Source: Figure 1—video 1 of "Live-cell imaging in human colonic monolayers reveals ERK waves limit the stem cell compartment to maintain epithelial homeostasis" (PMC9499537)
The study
The authors grow patient-derived human colon organoids as flat, two-dimensional cultures instead of 3D structures, and use live imaging with fluorescent reporters to study how cells and kinase signalling behave in the epithelium.

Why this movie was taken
It is part of the basic description of the culture system. The cells are GiLA1, a line from a human adenomatous colon polyp. Organoids were dissociated into single cells and plated on a thin layer of Matrigel in 384-well imaging plates. No experimental perturbation is described for this movie. Left panel (labelled 640S): H2B-iRFP670, a histone marker that labels nuclei, shown in magenta. Right panel: brightfield of the same field. The caption gives one image every 15 min over 120 hr; the printed clock runs from 0 to 119.75 hours. The file has fewer distinct frames than that interval implies, so use the printed clock. Scale bar 100 µm.

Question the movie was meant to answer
Starting from dissociated single cells, how do the number, movement, shape and arrangement of the cells change over about five days, if at all?

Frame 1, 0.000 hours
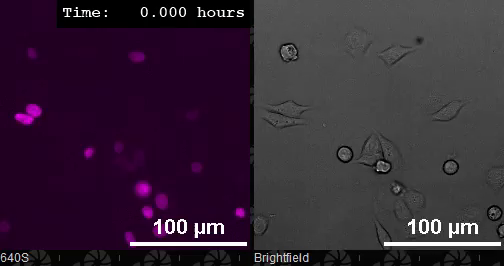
These cells come from a human adenomatous polyp, colon epithelium carrying early tumour changes, and dissociation has stripped them of the neighbours and polarity they had in organoids. Matrigel supplies laminin and collagen IV, which epithelial cells generally grip through integrins, letting actin-driven protrusions flatten them. In colon epithelium, cells that meet normally build E-cadherin junctions, and growth-factor signalling through EGFR and ERK, with Wnt activity, supports division. The movie asks whether scattered cells can multiply, move and rebuild an epithelium on a flat surface. H2B-iRFP670 is incorporated into chromatin, so it tracks nuclei and should show mitosis and nuclear collapse; its strength differs widely between nuclei, probably reflecting unequal reporter expression.

At clock zero the population is sparse, with roughly twenty cells and mostly bare matrix. Many cells have already attached and spread into spindle or polygonal shapes with tapered ends, so recording began some time after plating. Others remain round and refractile: they may be unattached, dying or in mitosis, and one frame cannot separate these. A few spread cells touch as a side-by-side pair and a small central cluster, either sister cells or chance neighbours. No continuous sheet exists yet.

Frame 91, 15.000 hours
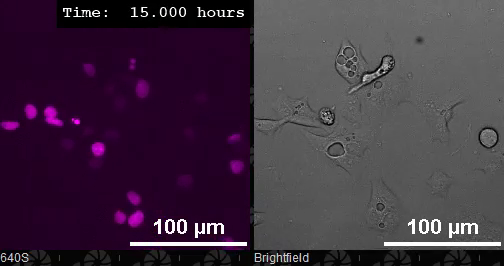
The surviving cells have entered a phase where division, death and migration run together, with only a small net gain yet. A dim cell near the top rounded at 1.25 hours and was two touching round bodies by about 2, and a right-hand and a lower cell each did the same between about 9 and 10, so rounding often meant mitosis here rather than detachment. The initial left-hand pair came apart early but met again by about 9 hours, so that contact was reversible; one of the two then rounded and split its chromatin into two compact plates by 10, and its daughters had begun re-spreading by 15. Another rounded cell at the right now holds a bar-like chromatin mass, probably in mitosis.

One round cell was dying: its H2B condensed and fragmented by 2.75 hours and its granular remnant persists, consistent with apoptosis. Another cell, above, now shows fragmented chromatin and a contracted body.

Cells wander and change shape, and others flatten into broad, thin sheets. Several accumulate vacuoles, which enlarge over hours in the upper-left cell; swollen endosomes, macropinosomes or misplaced lumens are possible, but no marker distinguishes them.

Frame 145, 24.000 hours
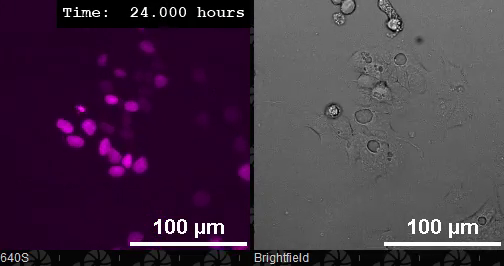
The scattered cells are now gathering into one patch, through migration plus local division. The left-hand group travelled inward while the lower group moved toward it, and their bright nuclei met at about 22.75 hours; these opposing paths rule out simple stage drift. The cells probably stay once they touch, as E-cadherin contacts would favour, but chance encounters or attraction through matrix or secreted cues could also bring them together, and no junction marker is present.

Division adds to the patch: the bright, round central nucleus held until 19.25 hours, formed a plate at 20, then two smaller nuclei lay in its place by 21, while a dimmer neighbour showed two narrow chromatin masses resembling anaphase. The vacuolated upper cell rounded and its nucleus appears to have become two by 22.75, suggesting its vacuoles did not prevent division. The rounded right-hand cell suspected of mitosis did divide, lying as two touching round bodies at 15.25 hours, and another right-hand cell rounded and split by about 16.25; their daughters flattened again.

The patch is still loose and irregular, and several thinly spread cells to its right remain outside it.

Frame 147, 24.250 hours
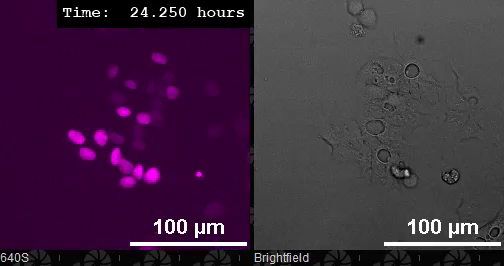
The attached patch is essentially unchanged over these 15 minutes, and what changed is which cells and remnants stayed in place. All spread cells and their nuclei shifted together by the same amount with their spacing preserved, so this is a repositioned field, not migration. The large vacuoles moved with their cells too.

The fragmented apoptotic remnant beside the left group and the refractile body over the upper patch are gone from those places. A granular body with one compact H2B spot now lies to the right, and refractile material sits by the lower patch. Fluid flow probably carried loose dead cells about, perhaps during a medium change, though none is described. Spread cells held on, consistent with firm matrix adhesion; disappearance here therefore need not mean death or clearance at that moment.

The lowest right nucleus of the patch looks rounder and brighter, next to a rounded body. It may be entering mitosis, but changed focus or a settled cell above it could look alike.

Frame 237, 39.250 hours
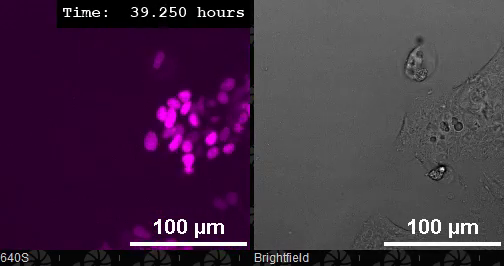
The loose patch has pulled itself into a cohesive island that moves as a group toward the cells on its right. Its trailing edge advanced roughly 60 µm, and the distance from its trailing nuclei to those of the right-hand cells had already shrunk by about 20 µm at 30 hours; this change of spacing shows collective migration rather than drift. The loose dead cell carrying the compact H2B remnant is no fixed reference: it travelled about 35 µm by 31 hours, held still until about 35, then came against the island. The island tightened by 29 hours, joined the right-hand cells by about 34, and had flattened again by 39. Smooth concave margins strung between anchored points suggest tension, probably actomyosin cables transmitted through E-cadherin junctions; neither is labelled.

Nuclei are now more numerous and closely packed. Arrivals explain some of this and division probably adds more, but no split can be followed with confidence here.

The large vacuoles have given way to a few small ones, perhaps through emptying, fusion or reorganisation as contacts formed. A solitary vacuolated cell above remains outside, changing shape with a granular body against it, possibly engulfed debris. The island now abuts the dead remnant, and another sheet is entering below.

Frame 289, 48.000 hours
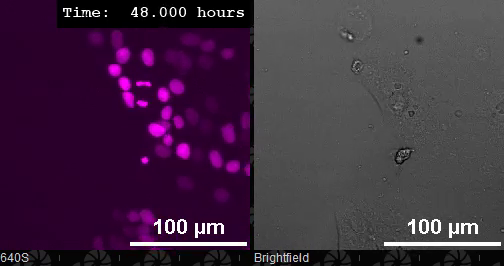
The island has reversed direction and is now spreading outward over bare matrix as a flatter sheet while its cells divide within it. Nuclei that overlapped at 39 hours separate, and those at the leading margin travel roughly 50 µm up and away from the right-hand cells. Spacing changes between nuclei, so drift alone cannot explain this. Protrusive crawling at the free edge probably pulls followers through their junctions, and the smooth concave margin again suggests tension.

Division is now directly visible. Two compact chromatin plates at 40.75 hours become interphase-like nuclei by 42, and another cell holds a metaphase-like plate at 46.75. At 48 hours parallel plates about 17 µm apart mark late anaphase, probably from the large mottled nucleus there 75 minutes earlier. The dividing cell rounds while still surrounded by neighbours.

The dead remnant moves with the margin, probably stuck to it. The solitary vacuolated cell met the island by 40.75 hours; a large clear vesicle, of uncertain origin, now sits there.

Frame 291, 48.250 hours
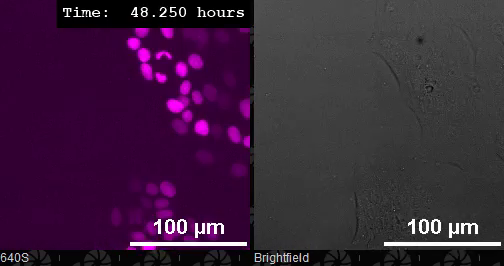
The dividing cell is finishing chromosome separation while the epithelium around it stays intact. Its two chromatin plates moved slightly farther apart, from about 17 to 19 µm. The upper one bowed into an arc opening toward its sister, perhaps because outer chromosome arms trail, and the lower one became more compact. This fits late anaphase passing into telophase; cytokinesis is not resolved.

The apparent jump of the sheet is not migration: the other nuclei, including those of the lower sheet, shifted together with nearly unchanged spacing, as at 24 hours. More of the lower sheet is therefore in view without having advanced.

The compact H2B remnant and refractile bodies are missing from their expected positions, as is the clear vesicle, while the spread cells remain. The remnant was thus only loosely held, weakening my idea that it was stuck to the margin. The 24-hour recurrence strengthens the case for medium exchange washing away debris. The smooth concave edge survived, consistent with firm anchorage and sustained tension.

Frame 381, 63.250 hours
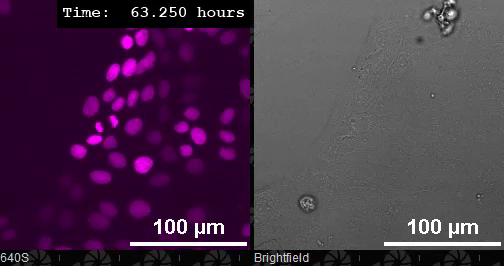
The epithelium is closing the gap between its two sheets while a burst of divisions supplies more cells. The 48-hour anaphase had resolved into interphase nuclei by 50.75 hours. The upper sheet then moved outward and down; one bright nucleus travelled about 60 µm in 15 hours, and the bay between the sheets filled with nuclei by about 60 hours. The concave margin is now a nearly straight diagonal front, as expected if crawling and junctional tension draw the edges together.

Many nuclei enlarged before dividing, probably through growth in G2 and cell flattening. Divisions were sparse until 58.25 hours, when one cell was in anaphase; by 60.75 several neighbours held metaphase plates or newly separated chromatin, and another pair is separating near the front now. Relief of crowding through spreading may favour cycling, or siblings may share timing; the movie cannot distinguish these. The granular round body shifts independently of the nuclei, consistent with a loose dead cell.

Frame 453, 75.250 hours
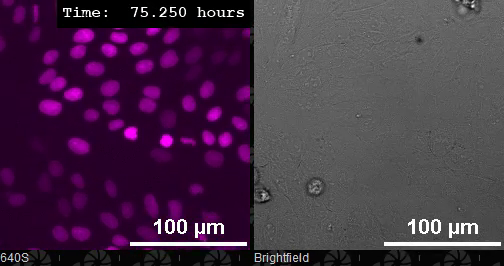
The epithelium keeps dividing while it spreads into the remaining bare matrix, so the sheet gains cells and area together. After about 67 hours the upper sheet turned away from the lower one. The bright nucleus at its corner travelled about 45 µm up and outward, much farther than the loose granular body, so drift is not enough to explain it. The straight front is no longer distinct, and nuclei at the far side suggest another sheet is arriving. Thin lamellae may cover the rest, but H2B cannot show them.

Mitoses came one after another in both sheets, which argues against the synchronous burst I considered. The brightest nucleus stayed large until 73.25 hours, then split into two compact masses now about 30 µm apart, probably in telophase; a plate beside it is probably in metaphase. A bright cell nearby went from plate to anaphase between 73 and 73.25 hours. Plates seen at 65 and 67 hours each gave two nuclei within two hours. The 65-hour sisters parted to about 18 µm but have drawn back to about 10 µm and touch; retained junctions with little mixing could do this, and so could failed cytokinesis leaving both nuclei in one cell.

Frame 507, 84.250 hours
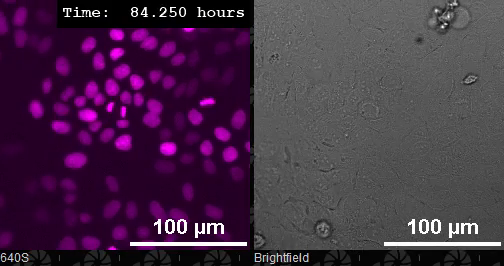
The epithelium is filling in mainly by division, with a run of mitoses in one neighbourhood of the upper sheet between about 80 and 84 hours. At 81.25 hours one cell held a metaphase plate, a brighter neighbour had condensed, irregular chromatin, and a large nucleus at the margin had become two compact masses about 27 µm apart. By 82.75 hours smaller nuclei lay in these places, and the nuclei that can be resolved in view have risen by roughly a quarter since 75 hours. Another cell is now in anaphase, its plates about 11 µm apart inside a faint rounded outline in brightfield, with a metaphase plate further right. I dismissed clustered mitosis too firmly at 75 hours; related cells sharing cycle timing could explain it, as could local signalling.

The presumed 75-hour telophase pair did form two interphase nuclei, now about 38 µm apart, so sisters can separate while staying in the sheet. Large nuclei yielding small, packed daughters suggests that division is outpacing spreading here. Refractile bodies move independently of the sheet, consistent with loose dead cells.

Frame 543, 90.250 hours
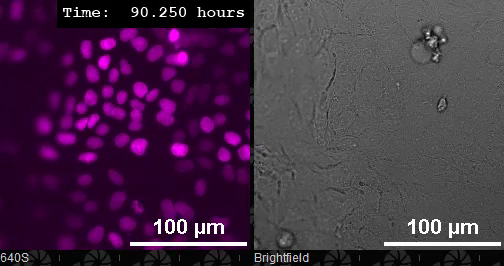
The local run of divisions peaks and then subsides, leaving a denser patch of small nuclei in an intact sheet. The 84-hour anaphase gave two interphase nuclei within about an hour. By 86.25 hours a neighbour had separated its chromatin while the cell beside it had coarse, condensing chromatin; that cell had two nuclei an hour later. The bright nucleus nearby condensed at 87.25 hours and divided by 88.25. Such adjacency favours shared timing, though several large nuclei among them did not divide. By 90 hours no clear metaphase or anaphase figure remains in this patch; one mottled nucleus in the lower sheet may be entering mitosis or fragmenting.

Crowding may restrict sister separation: the bright nucleus's daughters stay about 9 µm apart, whereas a margin cell's daughters lie about 33 µm apart.

Two intense, compact H2B spots track the drifting refractile clump, so they are probably dead cells above the sheet. Left-side nuclei blur as ridges appear in brightfield, suggesting local lifting or folding, or a focus change.

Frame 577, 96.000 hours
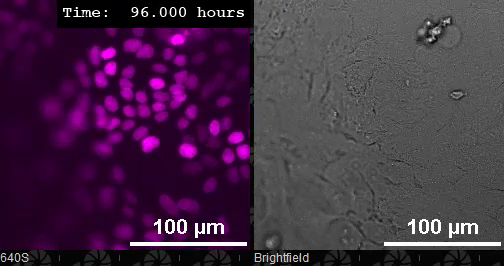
The epithelium keeps dividing, and one mitosis is abnormal: two large, touching nuclei gave a single X-shaped chromatin figure at 93.25 hours, then four compact masses by 94 and small nuclei there by 95. This fits a tetrapolar spindle. The two nuclei were the sisters of the 65-hour division, which had come back into contact by 75 hours and overlapped by 79. The parent was therefore probably binucleate after failed or reversed cytokinesis, with extra centrosomes; in other human cells, daughters that fuse back after cytokinesis can later divide on multipolar spindles [PMC4891019]. Two neighbours dividing together is less likely, given one shared cross, though membranes are unlabelled. Daughter ploidy and cytokinesis are not shown.

Elsewhere, a nucleus condensed at 92 hours and left two nuclei about 16 µm apart by 93.25. The mottled lower nucleus has become two small ones, confirming mitosis over fragmentation.

The left margin is being pulled or pushed inward: nuclei there shift about 14 µm, far-side nuclei only about 3. Their blurring and the ridges spread inward while neighbouring nuclei stay sharp, supporting folding or lifting over a uniform focus change.

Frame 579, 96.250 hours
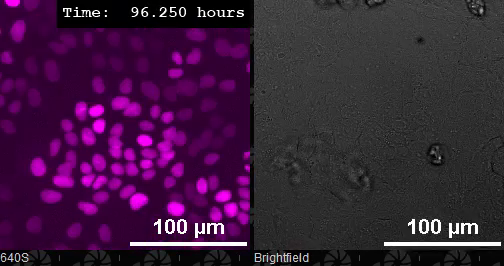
The epithelium remains attached and continuous through another abrupt 24-hour disturbance, while its blurred left side returns to focus. The interior nuclei keep their arrangement although the whole field has shifted about 50 µm, so this is repositioning, not migration. The nuclei that now come into view, sharp but varied in H2B brightness, show that the cell layer extends well beyond the earlier view.

The left-side nuclei regain crisp outlines and the brightfield ridges largely disappear, yet most of these nuclei stay within a few micrometres of their expected positions. A tight fold should have lengthened as it opened, so my folding idea weakens. Gentle lifting of the cells or their Matrigel that then settled, or a local focus error, fits better.

The refractile clump and the intense H2B spot beneath it vanish together, supporting a loose dead cell above the sheet. This recurrence again suggests medium exchange. No new mitosis is clear in this interval.

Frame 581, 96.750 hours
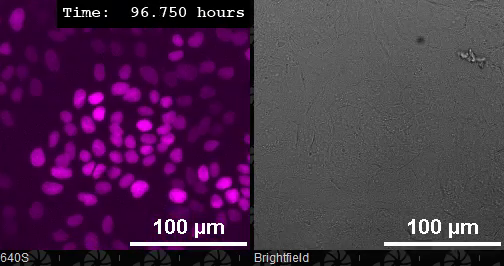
The epithelium is probably relaxing after the disturbance, its remaining slack flattening out while cells keep their neighbours. Most nuclei shift together by about 11 µm in half an hour, several times faster than earlier sheet migration, so most of this is probably further repositioning of the field. The displacement is uneven, however: nuclei in the sheet's lower-left part lag those at its centre by roughly 4 µm, slightly widening the spacing across the region where blurred ridges lingered at 96.25 hours. Those ridges are now gone.

I discounted folding too strongly; this small extension fits a shallow buckle or lifted patch settling back, although active cell movement could contribute.

The nuclei remain smooth and interphase-like, with no clear new mitosis or nuclear collapse. Their preserved order suggests that adhesion holds the layer together. Refractile bodies are rearranged or missing while the nuclei beneath persist, again consistent with loose debris.

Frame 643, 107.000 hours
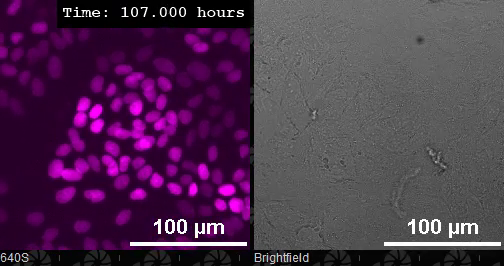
The epithelium is still adding cells inside a continuous sheet, and a second mitosis looks abnormal. Two large nuclei at the upper edge of the dense patch, side by side since at least 80 hours, persisted until about 101.25 hours, then gave way to one branched chromatin figure at 102; by 103.25 at least three small nuclei lay there, with a fourth possibly overlapping. Brightfield shows a single large rounded outline enclosing the branched figure, which favours one cell. A binucleate cell dividing on a multipolar spindle fits again, so such errors may recur in this polyp line, though the spindle remains unseen.

Other divisions look bipolar: two large bright nuclei split by 98.25 and 103.25 hours, and their daughters stay about 15–20 µm apart.

The dense patch also shears internally. Its left-side bright quartet and central bright nucleus slid in opposite directions by roughly 11 and 15 µm, which drift cannot produce. Cells are probably rearranging while junctions hold.

Ridges returned by 98.25 hours and faded later, so I called the sheet's relaxation too early.

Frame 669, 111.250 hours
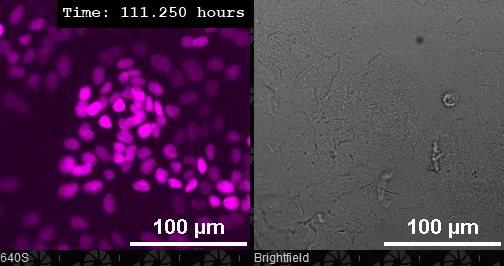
The densest patch is contracting toward its centre while division continues at its edge. Its central bright nucleus moved about 15 µm toward the left-side quartet, nuclei on the opposite flank came inward by about 11 µm and those below rose by a similar distance. Dim nuclei just outside shifted only 3–4 µm, so this is local convergence, not drift. The sliding I described at 107 hours has thus become compaction.

Central nuclei now overlap and several look narrow and upright, as expected if cells are squeezed into taller columns or slip over one another; a side view would be needed to tell. Actomyosin tension carried through junctions is a probable driver, with added cells contributing crowding. Faint curved wrinkles beside the patch at 108.75–110 hours could reflect strain in cells or Matrigel.

Just below, a smooth nucleus condensed into angular chromatin by 110 hours and left two small nuclei about 16 µm apart by 110.75. Faint specks beside that chromatin could be lagging chromosomes, but this appeared only briefly.

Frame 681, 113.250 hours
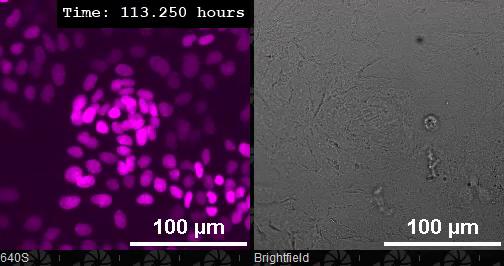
A third abnormal-looking mitosis has occurred in the epithelium, this time fitting a tripolar spindle. Two large, bright, adjacent nuclei in the lower right of the sheet gave way to one Y-shaped chromatin figure by 111.75 hours. It held until 112.25, then at least three compact nuclei appeared by 112.75, now roughly 16 µm apart in a triangle. In brightfield the same Y lies within one cell, which then draws into three lobes, so a cleavage into three was at least attempted. The two nuclei were probably the sisters of the division seen at 73 hours, which stayed within about 23 µm and later came together, as expected if cytokinesis had failed. Recurrence suggests that multipolar division is not a rare accident in these cultures; uneven chromosome inheritance is likely but unmeasured.

The dense patch stays tightly packed but has stopped contracting. Its central bright nucleus moves about 7 µm toward its lower side, and most nuclei below move a similar 3–12 µm the same way, so their distances to it grow or shrink by only a few micrometres: the inward convergence has stalled rather than reversed. Faint concentric texture over the core could mark crowded, raised cells or strained Matrigel.

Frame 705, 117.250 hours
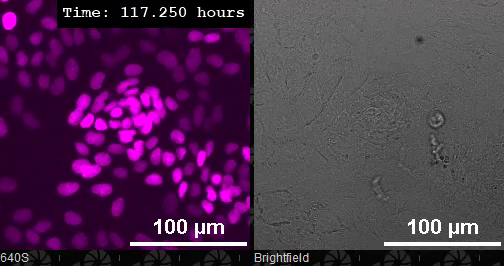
The dense patch is drawing in its lower neighbours again, so the stall I described at 113.25 hours was temporary. Nuclei below and to the lower right climb about 10–23 µm toward it, while its central bright nucleus moves only 1–2 µm. Dim nuclei to the upper left also approach by roughly 10 µm, but those above shift slightly outward, making this one-sided inflow rather than drift or symmetrical contraction. Bouts of approach separated by a pause suggest that fluctuating junctional tension and crawling shape the patch, though forces are unmeasured.

Two stacked nuclei at its lower edge overlap by 115.25 hours and remain merged in projection, as expected if crowding makes cells taller or layered. Curved nuclei partly encircle the core, where concentric brightfield texture has sharpened; a low dome is possible, but a lumen is not shown.

No clear mitosis appears. The three presumed tripolar products persist as compact nuclei, now about 12–15 µm apart, so these daughters show no early collapse.

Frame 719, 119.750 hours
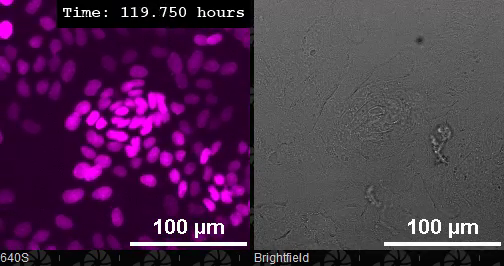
The dense patch largely stops drawing in its lower neighbours and rearranges internally instead. Nuclei below and to the left move about 3–6 µm farther from its central bright nucleus, those to the lower right still close by about 2–3 µm, and that nucleus itself moves only about 3 µm, so the last inflow was another temporary phase. Mainly between 118 and 118.75 hours, a lobed H2B mass at the core's lower edge becomes a sideways bar about 17 µm long, fitting a squeezed nucleus or two overlapping nuclei sliding apart. The concentric brightfield texture strengthens and fine lines sharpen beside it, perhaps reflecting strain in cells or Matrigel; a lumen remains unproven. In another movie from this study, GiLA1 monolayers form a similar crowd of small, curved nuclei that its caption calls a node, so this patch is probably one.

No mitosis is clear, and the three presumed tripolar products remain compact and intact.

Over five days, some twenty scattered, migratory cells gave rise, through division and merging with arriving cells, to a crowded, apparently continuous epithelium that keeps rearranging. Because the field was repositioned, nuclear counts cannot give exact growth.

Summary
GiLA1 polyp cells rebuild an epithelium by crawling together, holding on to neighbours and dividing within the growing layer. At 0 hours about twenty cells were scattered, many already spread on Matrigel. During the first 15 hours migration, division and death ran together, with only a small net gain. Cells gathered into a loose patch by 24 hours and a cohesive island by 39, which moved collectively, then reversed and spread by 48. Its smooth concave margins suggest actomyosin tension carried through E-cadherin junctions, though neither was labelled. The gap to a second sheet filled with nuclei by about 60 hours.

Cells rounded and divided among their neighbours, with clustered mitoses around 80–90 hours producing smaller, more closely packed nuclei. From about 107 hours a dense patch, probably what this study calls a node, sheared, contracted, paused, drew in its lower neighbours again and then largely stopped. Abrupt field shifts near 24, 48 and 96 hours carried off loose dead material while attached cells stayed, probably reflecting medium changes.

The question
The movie answers this partly: the direction of change is clear, its rates are not. Number rises from about twenty cells (0 hours) to roughly a hundred resolvable nuclei (119.75), through visible divisions (from about 2 hours on) and arriving cells. Movement passes from individual wandering to collective migration (24–48), then local rearrangement (107–119.75). Spindle-shaped, polygonal and round cells become a flat sheet; later nuclei are smaller, crowded and overlapping. Arrangement goes from isolated cells to patch, island and apparently continuous epithelium with one dense patch. Repositioning and cells entering the view prevent a growth rate. Without membrane, junction or depth information, individual cell shape, complete confluence and polarity remain unresolved.

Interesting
1. Three mitoses looked multipolar (93–95, 101–103 and 111–113 hours), each following two adjacent large nuclei. Two of these pairs could be followed back to the sisters of earlier bipolar anaphases (65 and 73 hours) that later came back together, and brightfield showed one outline around the second figure and three lobes after the third. Failed or reversed cytokinesis, leaving binucleate cells with surplus centrosomes, would explain this, as reported in other human cells [PMC4891019]. I am fairly confident in multipolarity and moderately in its cause. Labelling membranes, centrosomes and tubulin, and sequencing single daughters, would test it.

2. The dense patch contracted by 111 hours, paused, then drew in its lower neighbours again by 117, while concentric brightfield texture sharpened. Another movie of this line shows a similar node of small, curved nuclei. This could be early doming or layering driven by fluctuating tension. The movements are fairly certain; the three-dimensional form is a guess. Confocal side views, ZO-1 and myosin reporters, and acute myosin inhibition would help.

3. Neighbouring cells divided close together in time around 80–90 hours. Sibling cycle timing or local signalling, such as ERK pulses, could explain this; chance remains possible, so confidence is low to moderate. Lineage tracking with ERK and cell-cycle reporters, compared statistically with randomised positions, would separate these.

